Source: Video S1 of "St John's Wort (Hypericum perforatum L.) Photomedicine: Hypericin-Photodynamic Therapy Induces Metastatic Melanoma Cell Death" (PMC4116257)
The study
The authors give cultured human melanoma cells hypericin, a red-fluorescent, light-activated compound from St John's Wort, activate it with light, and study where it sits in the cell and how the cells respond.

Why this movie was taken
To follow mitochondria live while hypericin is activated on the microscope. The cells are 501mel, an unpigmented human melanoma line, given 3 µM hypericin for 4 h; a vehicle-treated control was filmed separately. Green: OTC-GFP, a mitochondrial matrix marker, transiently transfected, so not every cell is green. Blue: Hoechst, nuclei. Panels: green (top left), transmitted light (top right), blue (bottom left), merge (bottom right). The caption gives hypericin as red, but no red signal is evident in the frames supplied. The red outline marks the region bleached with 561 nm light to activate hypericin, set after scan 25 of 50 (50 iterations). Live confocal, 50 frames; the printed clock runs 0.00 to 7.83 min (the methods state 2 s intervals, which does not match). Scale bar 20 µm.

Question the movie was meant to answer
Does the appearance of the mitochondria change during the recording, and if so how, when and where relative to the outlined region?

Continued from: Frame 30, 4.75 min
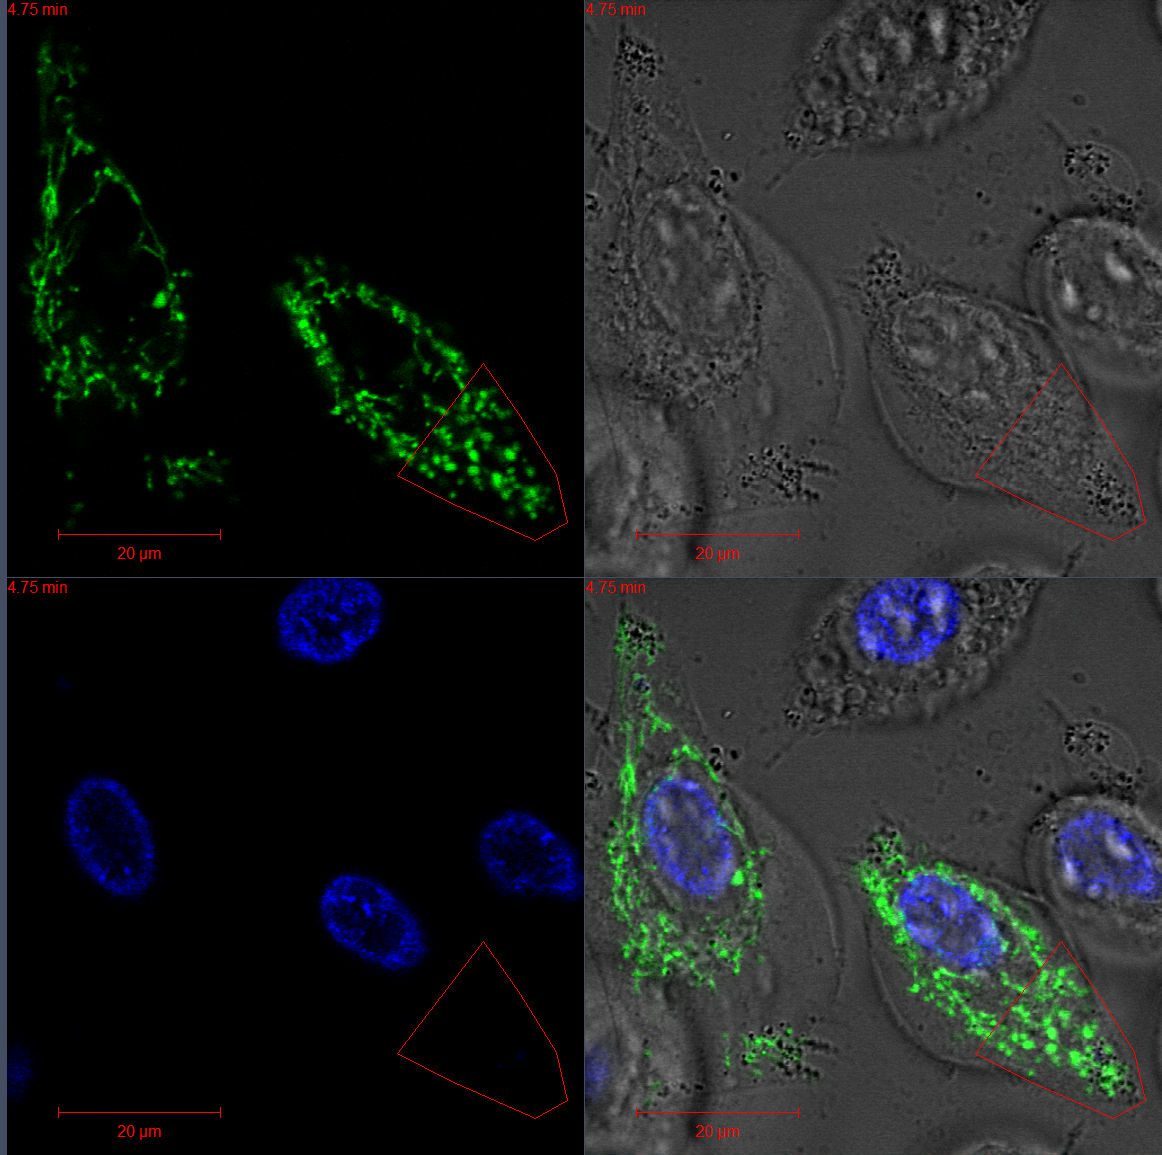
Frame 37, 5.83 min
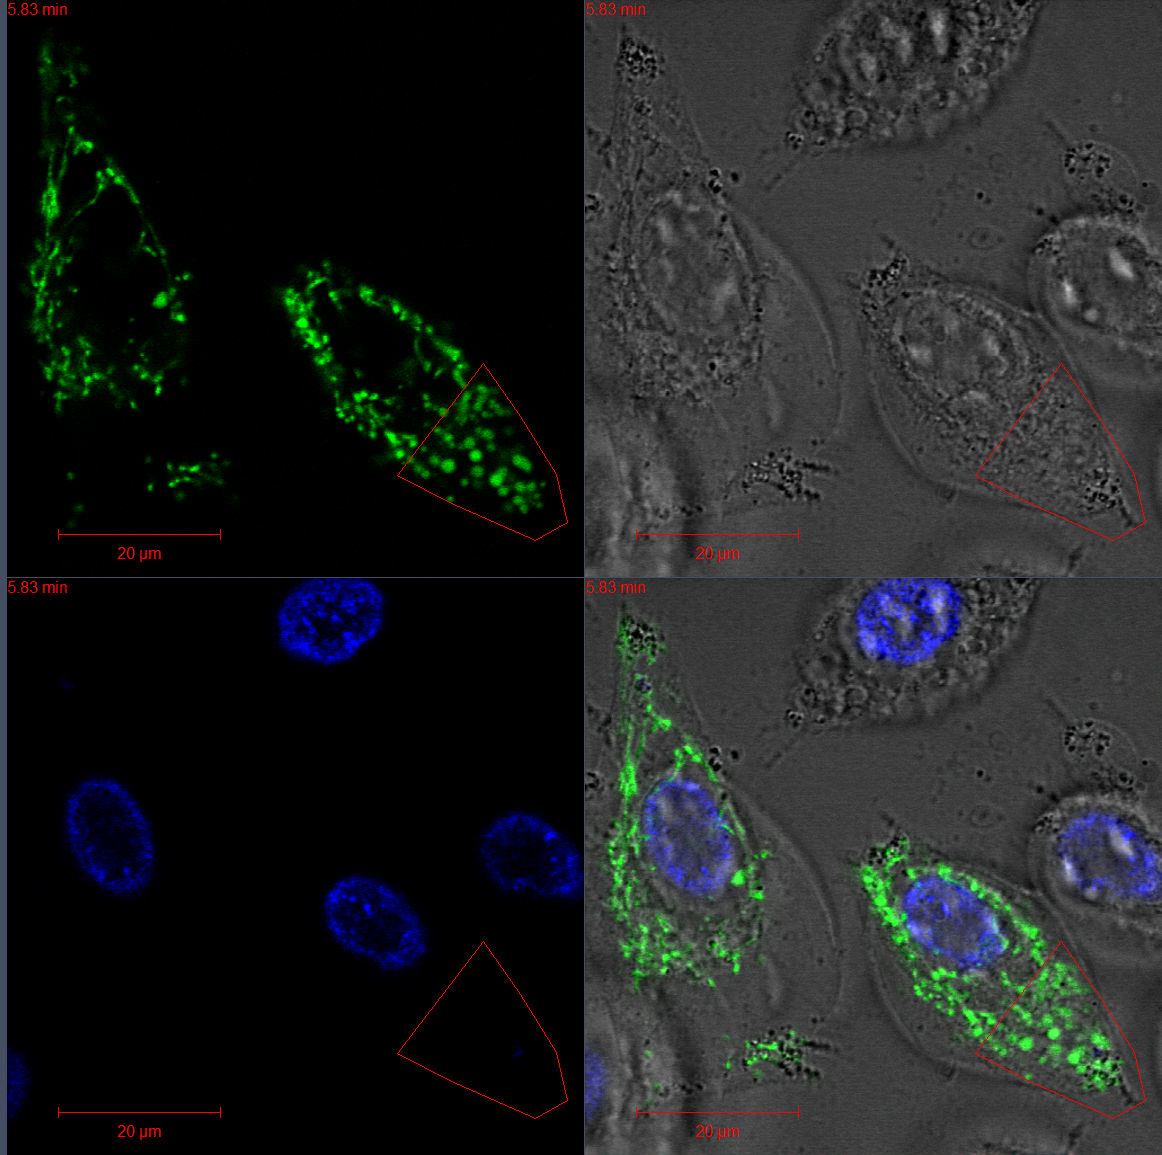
The mitochondria in the activated end do not recover within this minute. They stay separate and rounded, with a typical width now about 1.5 µm, and OTC-GFP in this end falls to about three quarters of its pre-pulse level. Matrix swelling would dilute the marker, but leakage, bleaching or a focus change could also contribute.

The swelling still falls off near the outline. Beyond it, the target cell's mitochondria are short and beaded, mostly under 1 µm wide, with a few curved tubules beside the nucleus, so the large-body form has not spread through the cell. That fits oxidants acting near where they form. The labelled neighbour keeps its long tubules and its compact body, though mitochondria in its granule-rich process become sparser and more beaded.

The target cell as a whole then contracts and abruptly slackens. Between about 4.9 and 5.67 min the irradiated tip draws its granules inward by roughly 1 µm, leaving a thin strand, probably a retraction fibre, and the opposite tip also gathers its granules. By the next scan, 5.83 min, the irradiated tip slips back by about 0.7 µm and the texture changes across the whole cell. The upper cell made the same contract-then-slacken sequence before the pulse. It probably marks sudden loss of contractile tension, through ATP loss or failure of the surface membrane, but neither is measured.

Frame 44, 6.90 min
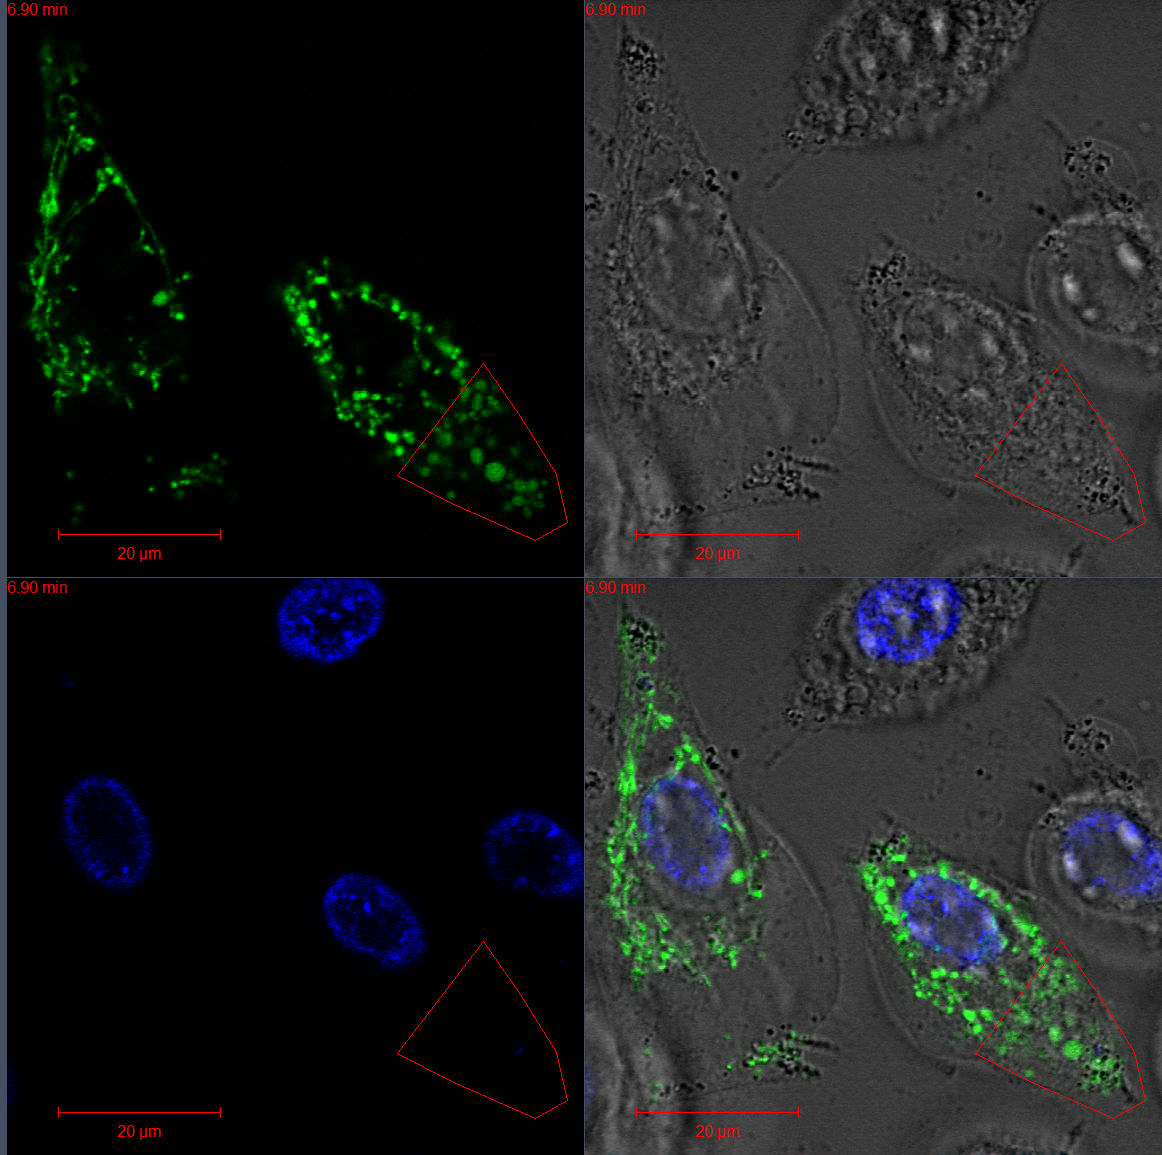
Mitochondria in the activated end go from swelling to losing matrix signal. After its gradual decline, OTC-GFP there drops by about 30% between 5.83 and 6.44 min, then slows, ending near half its pre-pulse level. The drop comes minutes after the pulse, stops near the outline and follows directly on the target cell's slackening, so neither instant bleaching by the pulse nor field-wide imaging bleaching explains it well. One body about 2 µm across keeps its signal until 6.14 min, then loses most of it within two scans as its outline breaks down, which looks like rupture. Beside it, an elongated pair or cluster rounds into a sphere that widens to about 2.3 µm as its peak signal falls but its total in the section hardly changes, as swelling and dilution would produce. No diffuse OTC-GFP builds up between the bodies, so released marker must disperse or lose fluorescence. Acidification of a depolarised matrix, which dims many GFPs, could add to the loss.

Beyond the outline, the target cell's beads become rounder and more separate, many near 1 µm but still bright, even at the far end, although at least one curved tubule beside the nucleus remains. Rounding is therefore now widespread in this cell, so the confined effect is the strong swelling and dimming. The labelled neighbour keeps long tubules, so imaging light alone is a less likely cause, unless this cell is more sensitive. The target cell's outline and granules barely move any more, consistent with arrest.

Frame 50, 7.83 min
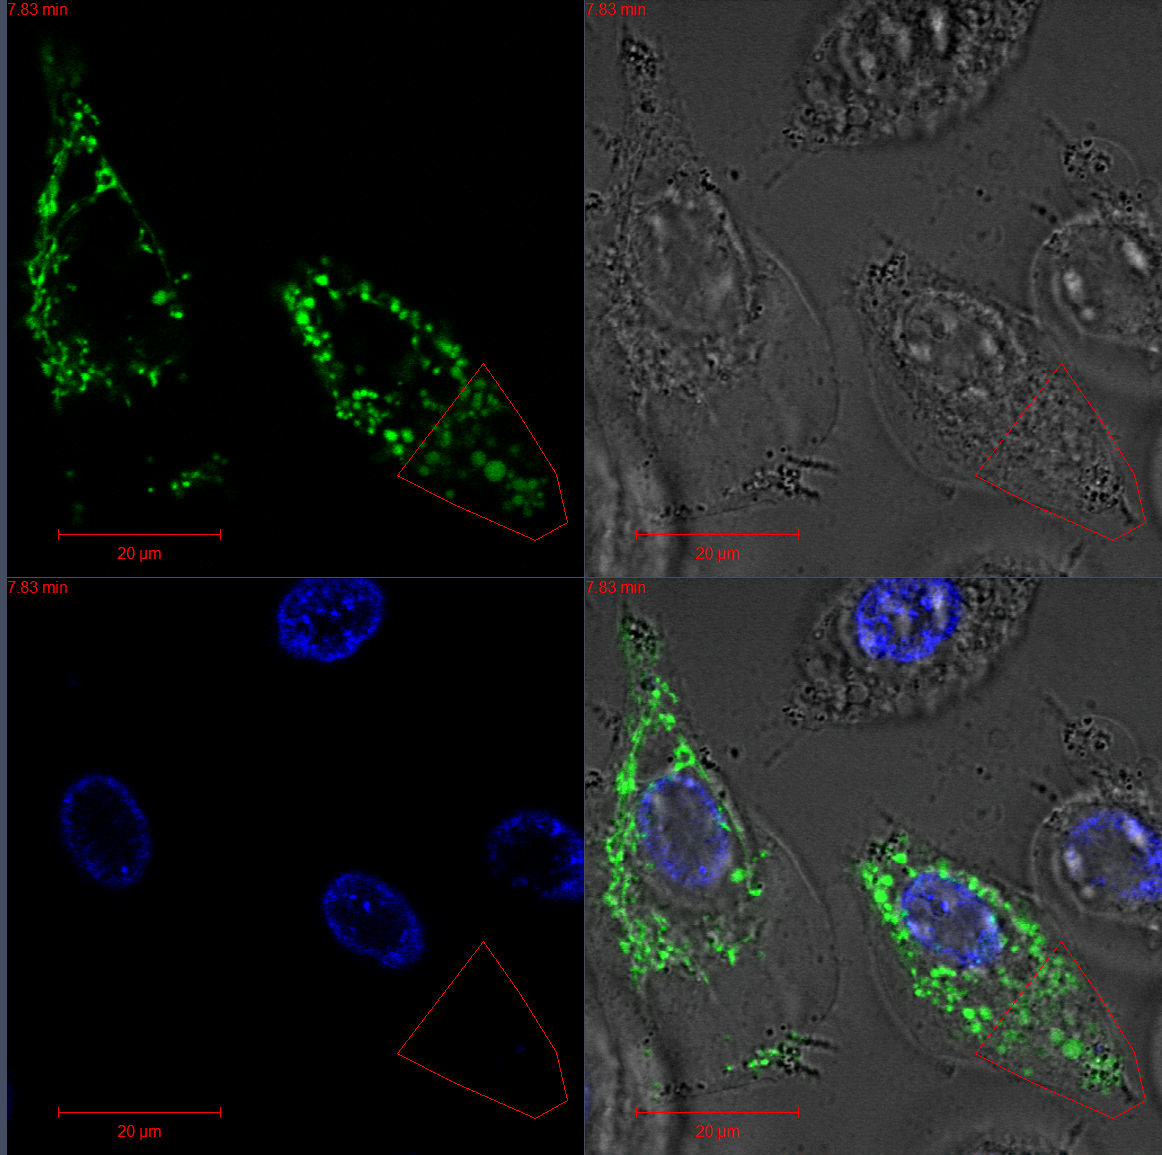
The target cell's mitochondria have nearly stopped changing, and nothing suggests repair. In the activated end, the swollen bodies remain separate and overall OTC-GFP holds near half its pre-pulse level. The largest body still creeps from about 2.3 to 2.5 µm while its peak dims slightly and its total in the section stays nearly constant, so its matrix is probably still swelling and diluting rather than leaking. Beyond the outline, the beads stay smaller and brighter, and no tubular network re-forms, though a curved tubule beside the nucleus survives. Damage therefore remains graded: rounding through most of this cell, but strong swelling and signal loss only where hypericin was activated.

The labelled neighbour keeps long tubules beside its nucleus, while a small ring appears above it. Mitochondria can curl into rings under oxidative stress, but this could equally be crossing tubules entering the section.

The target cell's outline and granules stay almost motionless, as do the upper cell's, and nuclei show no pyknosis or breakup. Apoptosis is therefore not visible, but arrest after abrupt slackening could already be early necrosis; a membrane-permeability dye would decide. In the vehicle control, mitochondria stay tubular through the same recording and pulse, so hypericin, not light alone, is the likely cause of the swelling.

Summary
Hypericin generates oxidants when excited, and these act close to where they form. OTC-GFP, filling the mitochondrial matrix, reports how mitochondria respond. Until 3.72 min the target melanoma cell keeps a dense, largely tubular network, with mild shortening and an isolated rounded body before the pulse. The pulse follows scan 25. At 4.13 min the mitochondria in the activated end are already thicker, and by 4.75 min most are separate bodies about 1.3 µm across, formed by shortening, division or both. They then swell, the largest reaching 2.5 µm by 7.83 min. At 5.83 min the whole cell, after drawing in both tips, abruptly slackens and stops moving. OTC-GFP in the activated end then falls by about 30% in 0.6 min and levels off near half its pre-pulse value, with one large body appearing to rupture. The rest of that cell follows more mildly: its mitochondria are beaded at 5.83 min and largely rounded, but bright, by 6.90 min. The labelled neighbour fragments least and keeps long tubules beside its nucleus. No network re-forms by 7.83 min. Several unlabelled cells contract before the pulse and one abruptly slackens at 1.23 min, so ordinary imaging light may already stress hypericin-loaded cells.

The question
Yes. The mitochondria change from linked tubules to separate, swollen spheres, mainly after the pulse and most strongly inside the outline. The frames at 3.41, 4.75, 5.83 and 7.83 min show this. Outside the outline, the same cell's mitochondria round later and stay smaller and brighter. The neighbour's processes also hold short or beaded mitochondria by the end, so milder change is not confined to the target cell. The vehicle control, filmed and pulsed in the same way, keeps tubular mitochondria and nearly constant OTC-GFP inside its outline to the end. Light alone is therefore an unlikely cause, and the effect needs hypericin, although the control is one movie of a flatter, differently shaped cell. OTC-GFP does not measure membrane potential.

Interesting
The target cell contracts, slackens within one scan (9 s) and then stays still, and its loss of OTC-GFP speeds up just afterwards. The upper cell contracts, slackens and freezes similarly before the pulse, and the cell beside the target retracts about 4 µm and then recovers half. I am confident of the sequence, not its cause: ATP loss, surface-membrane failure or released adhesions could produce it. A permeability dye, an ATP sensor and less imaging light would test this.

Rounding reaches unpulsed parts of the target cell. Oxidant-triggered release between mitochondria, calcium or ATP loss could carry it; scattered or imaging light could also contribute. Calcium and potential sensors, a calcium chelator, and equal pulses beside the cell would test this.

Nuclear Hoechst dims inside while the rim stays brighter, in labelled and unlabelled cells alike. The vehicle control's nucleus shifts the same way, less strongly, so dye bleaching and focus probably explain much of it, and any hypericin effect on chromatin is uncertain. A tagged histone with z-stacks would help.

Bodies in the activated end behave individually: one loses its signal within two scans while its neighbour swells and keeps its total in the section. This suggests that inner membranes fail one mitochondrion at a time. I am moderately sure; fast volume imaging would separate rupture from movement out of the section.

